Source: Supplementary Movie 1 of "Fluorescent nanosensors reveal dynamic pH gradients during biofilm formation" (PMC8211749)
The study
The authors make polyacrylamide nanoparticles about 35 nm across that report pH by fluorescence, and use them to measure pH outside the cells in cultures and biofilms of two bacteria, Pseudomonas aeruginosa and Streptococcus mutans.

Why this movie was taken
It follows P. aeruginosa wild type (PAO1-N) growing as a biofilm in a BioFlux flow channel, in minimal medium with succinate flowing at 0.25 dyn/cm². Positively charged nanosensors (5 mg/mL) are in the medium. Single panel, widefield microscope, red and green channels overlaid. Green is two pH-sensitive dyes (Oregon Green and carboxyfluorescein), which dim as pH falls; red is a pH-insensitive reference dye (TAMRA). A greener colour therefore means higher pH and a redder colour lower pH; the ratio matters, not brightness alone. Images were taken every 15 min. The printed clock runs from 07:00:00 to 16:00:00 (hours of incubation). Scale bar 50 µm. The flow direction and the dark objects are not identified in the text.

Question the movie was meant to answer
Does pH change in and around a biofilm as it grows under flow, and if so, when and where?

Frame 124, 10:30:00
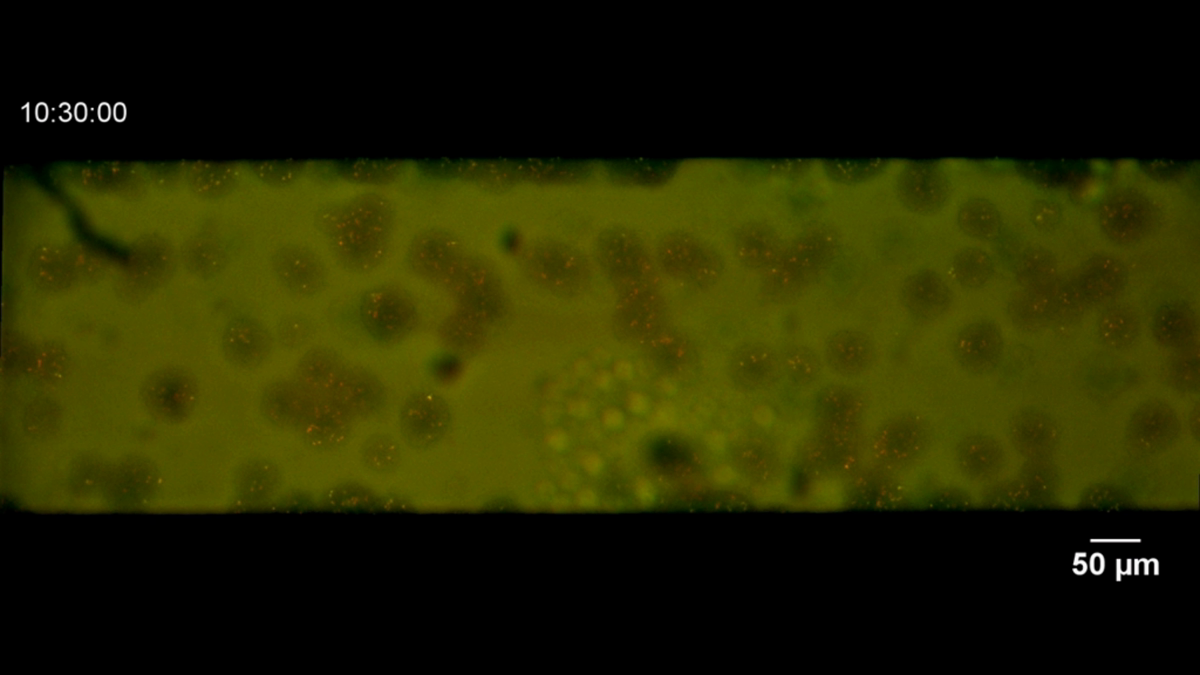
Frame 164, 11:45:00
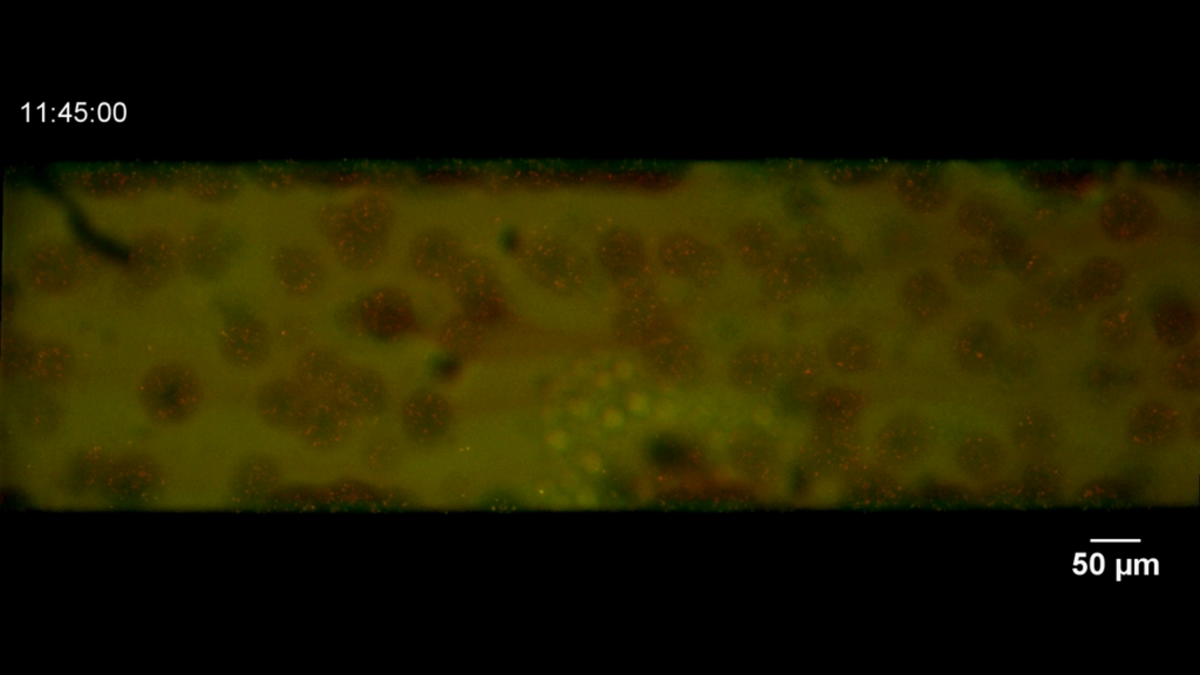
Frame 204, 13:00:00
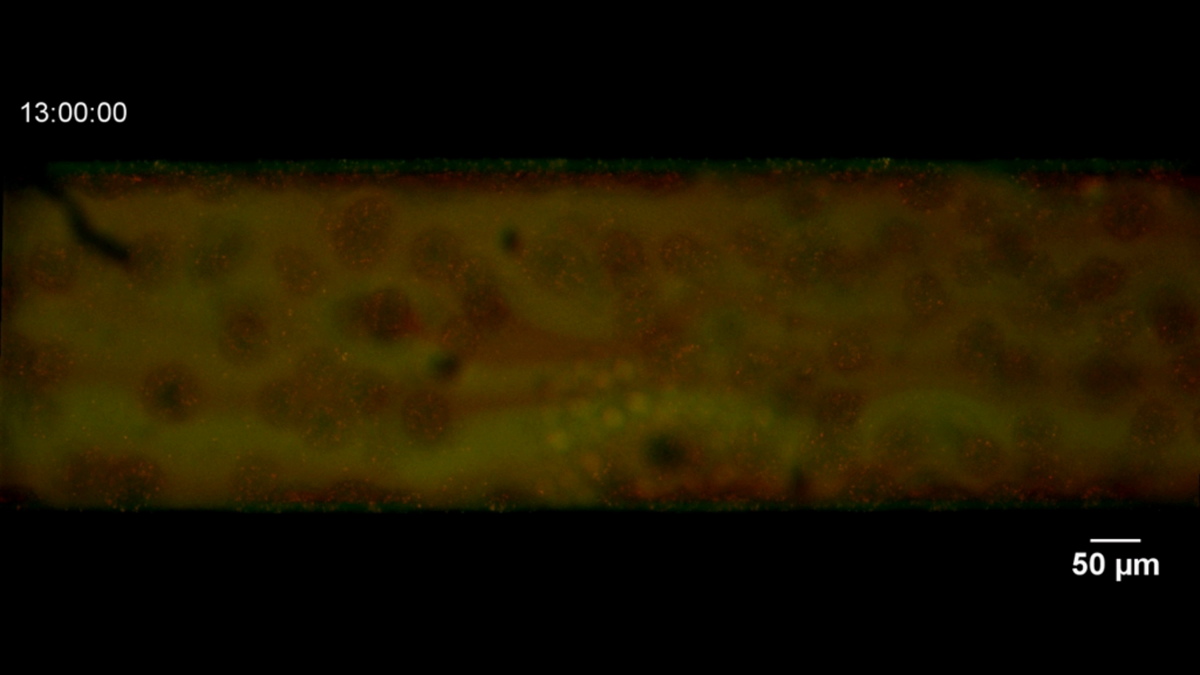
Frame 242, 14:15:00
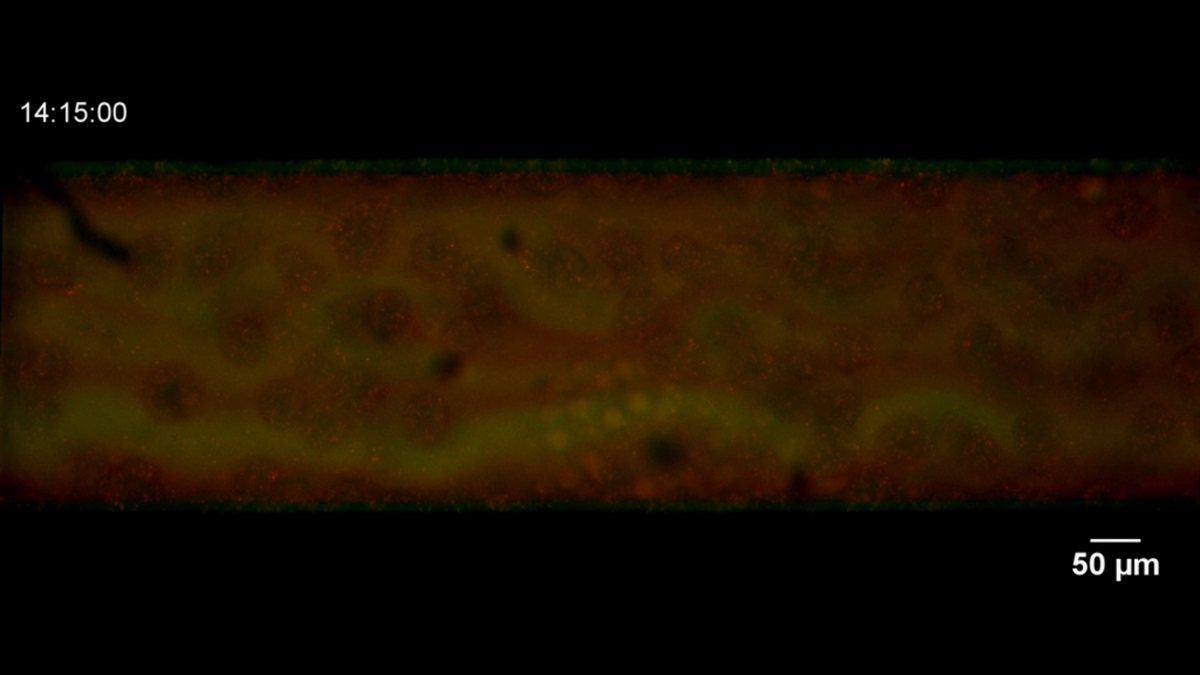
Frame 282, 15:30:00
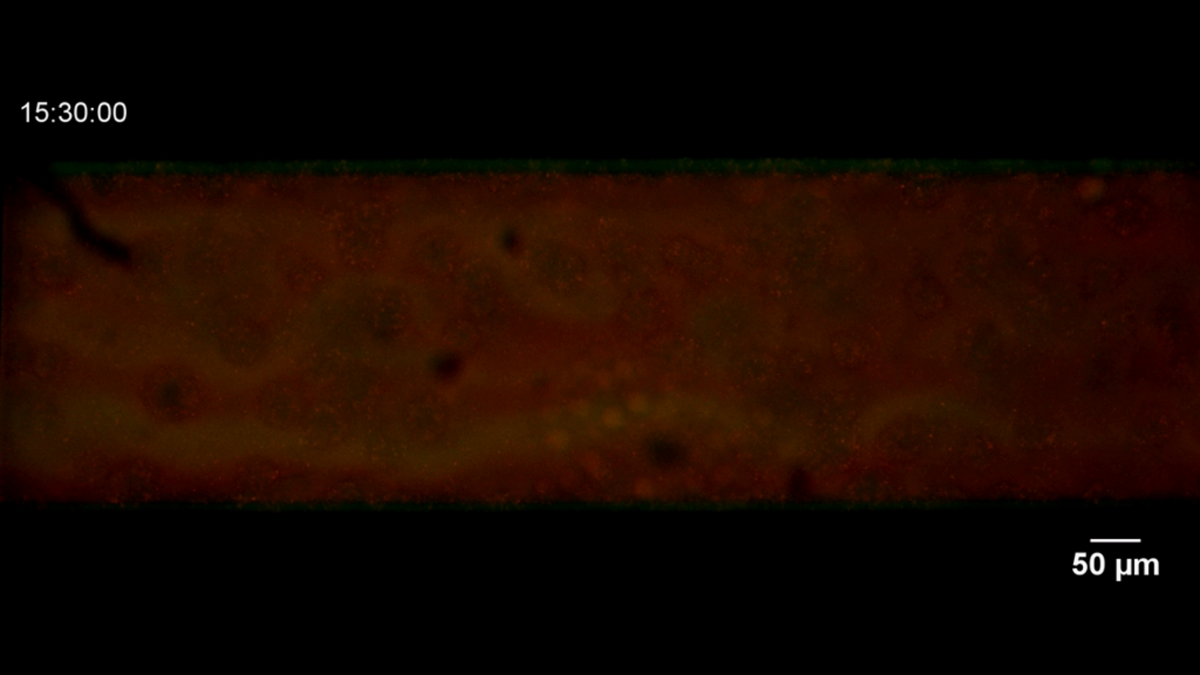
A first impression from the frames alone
Acidic tails and lanes look too narrow for freely diffusing acid at the stated shear. Seen: the tail is roughly 20 µm wide by the scale bar, narrower than its roughly 50 µm colony, and stays discrete for well over 150 µm. The winding lane keeps distinct flanks over most of the roughly 1.2 mm view. Established: 0.25 dyn/cm² in water in a channel about 75 µm deep (depth taken from the earlier notes) implies a mean speed near 0.3 mm/s, slower near the floor, and small acids or buffer diffuse at about 1e-9 m²/s. Inference: acid should spread sideways by about 30 µm within 170 µm of travel and by close to 100 µm across the view, so simple plumes should blur. The tails may be matrix streamers or surface-bound sensor, the lanes may be continually resharpened by acid released from biofilm on both sides, flow may be faster than nominal, or converging wakes and the nonlinear dye response may sharpen edges. This weakens the notes' view that laminar flow alone explains the pattern.

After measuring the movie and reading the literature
Biofilm acid tails blur less than expected
In one movie of a flowing bacterial biofilm, one reddish "acid" tail and the one long less-acid lane fade more slowly downstream than a simple model of dissolved acid predicts at the stated flow, but the cause is untested and shorter lanes in the same movie do not confirm the measurement.

First, what could not be tested: flow speed, stop-flow, raw channels, matrix stain and a second run are all unavailable, so the cause is open. Everything rests on one tail and one long lane in one movie, and 0 of 5 other ridge segments repeat the key number.

A Pseudomonas aeruginosa biofilm grows in a shallow channel. From about 11 h, reddish (apparently acid) tails trail from colonies, while a winding less-acid lane survives. The first reader asked whether these are too sharp for freely diffusing acid.

The features are real. The tail behind the solitary colony is about 26 µm wide (range 21-34), half its colony, and visible for about 150 µm. It widens in 2 of 5 epochs and not in 3 of 5. The lane keeps 20-40 µm edges over about 1.1 mm, with one interruption. The tail is mainly a loss of green, with red down only 1-5% and no excess of bright puncta, and appears along its length within 15 min. That argues against a dense streamer, not against a thin gel.

Width itself proves little: in simulated flow, ordinary acid also leaves tails narrower than the colony. Persistence is more telling. Tail contrast keeps 55-91% over about 120 µm at 7 of 7 times, against at most 17% simulated in the full colony field at the expected diffusion. For the lane, crest decay over curvature gives diffusion over speed of 0.10-0.37 µm in 12 of 12 non-independent fits, against about 1.5-2.7 expected; known values are recovered, somewhat low at the high end.

Against this: the other ridges gave 0.43 to 0.88 or unphysical negative values; the tail simulated alone fits almost as well with only a two- to three-fold gap; and my first, cruder simulation correlated better with stronger diffusion.

Faster flow is the plain remedy, but 1 mL for 20-24 h limits mean speed to about 0.5 mm/s unless refilled, and 2-8 mm/s would be needed (assuming 70 µm depth). A slow carrier, fixed matrix, local channelling or a sensor change other than pH remain possible.

The authors report the tails and suggest eDNA, EPS or metabolites; I found no diffusion test there or in ten searches. I put simple small-acid plumes being insufficient, for this lane and tail only, at about 55%, and a slow carrier or altered sensor at 15%.

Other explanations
(1) Ordinary plume of small acid with converging wakes, acid on both flanks and 3D effects; about 45%. For: narrow width is not diagnostic. Simulated tails at D/v 2.6 are 31-38 µm near the source and 33-35 µm at half prominence throughout. The other ridges and the isolated-plume comparison also lean this way. Against: main lane and tail persistence.

The next three overlap and share the other 55%; none was tested directly.

(2) Faster local flow; about 20%. Nominal mean 0.3-0.4 mm/s; 2-8 mm/s would be needed. Against: 1 mL of medium for 20-24 h caps mean speed at about 0.45-0.54 mm/s unless refilled, and would last 1.8-6.5 h at the needed speed. Strong clogging could still speed one lane. Depth 70 µm is assumed from the plate type.

(3) Slow carrier: shed polymer, or a lasting change in the sensor (binding, bleaching); about 15%. At 0.4-0.8 mm/s, D would be about 0.4-3e-10 m²/s. Also for: about 28 mM acid would be needed to reach pH 6.5 in assumed M9 plus succinate starting at pH 7.2, hard within seconds. Against: no direct evidence, and the widefield ratio was not calibrated for this run.

(4) Fixed matrix or bound sensor, or acid sustained by biofilm under the tail; about 20%. Against a dense, cell-rich streamer: red down 1-5% in the tail, 8-38% in 4 of 4 colonies; puncta not denser in the tail than in lanes at 4 of 4 times, about 2-4 times denser in colonies; onset simultaneous to 15 min. The small red loss fits a thin film, late values for two colonies (-8%) are not far from the tail, and a cell-poor gel or a filament formed within 15 min is not excluded.

(5) Display artefact: unlikely for position; the overlay exaggerates size (paper's ratio about 1.6 to 1.25). Bleaching by residence time is not excluded.

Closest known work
Nearest: PMC8211749 (opened): the same tails and the eDNA/EPS or metabolite ideas. What is left as new is only the comparison of tail and lane persistence with diffusion, for one lane and one tail.
PMC8291056 (opened by passages): pH ratiometry of S. mutans biofilms under flow; compared upstream with downstream and found no systematic pattern; no tails in the passages read.
PMC13059767 (opened by passages): P. aeruginosa in M9 under flow; simulates flow, diffusion and uptake of nutrients along the channel; not pH, not sideways spread.
PMC9197968 (opened by passages): pH nanosensor in E. coli biofilm with a reversibility control against bleaching, which I did not find for this flow movie.
PMC9380405, PMC10710452 (not opened; abstracts): physical and eDNA-based streamers.
PMC7500354 (not opened; abstract): model of signals carried by flow between aggregates.
Ten searches found no paper comparing pH-tail persistence with diffusion.

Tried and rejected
Narrow width as proof: rejected, simulated small-acid tails also measure 33-35 µm at half prominence.
Dense biofilm streamer: not shown by red or puncta.
Filament growing over hours: onset simultaneous within 15 min.
First simulation with automatic colony mask: favoured high D/v; mask missed many colonies, replaced by hand-placed colonies, correlation not repeated.
Generic ridge tracking: 5 segments, 0 of 5 repeat the main-lane value; counted against the claim.
One script ran out of memory and was rerun.

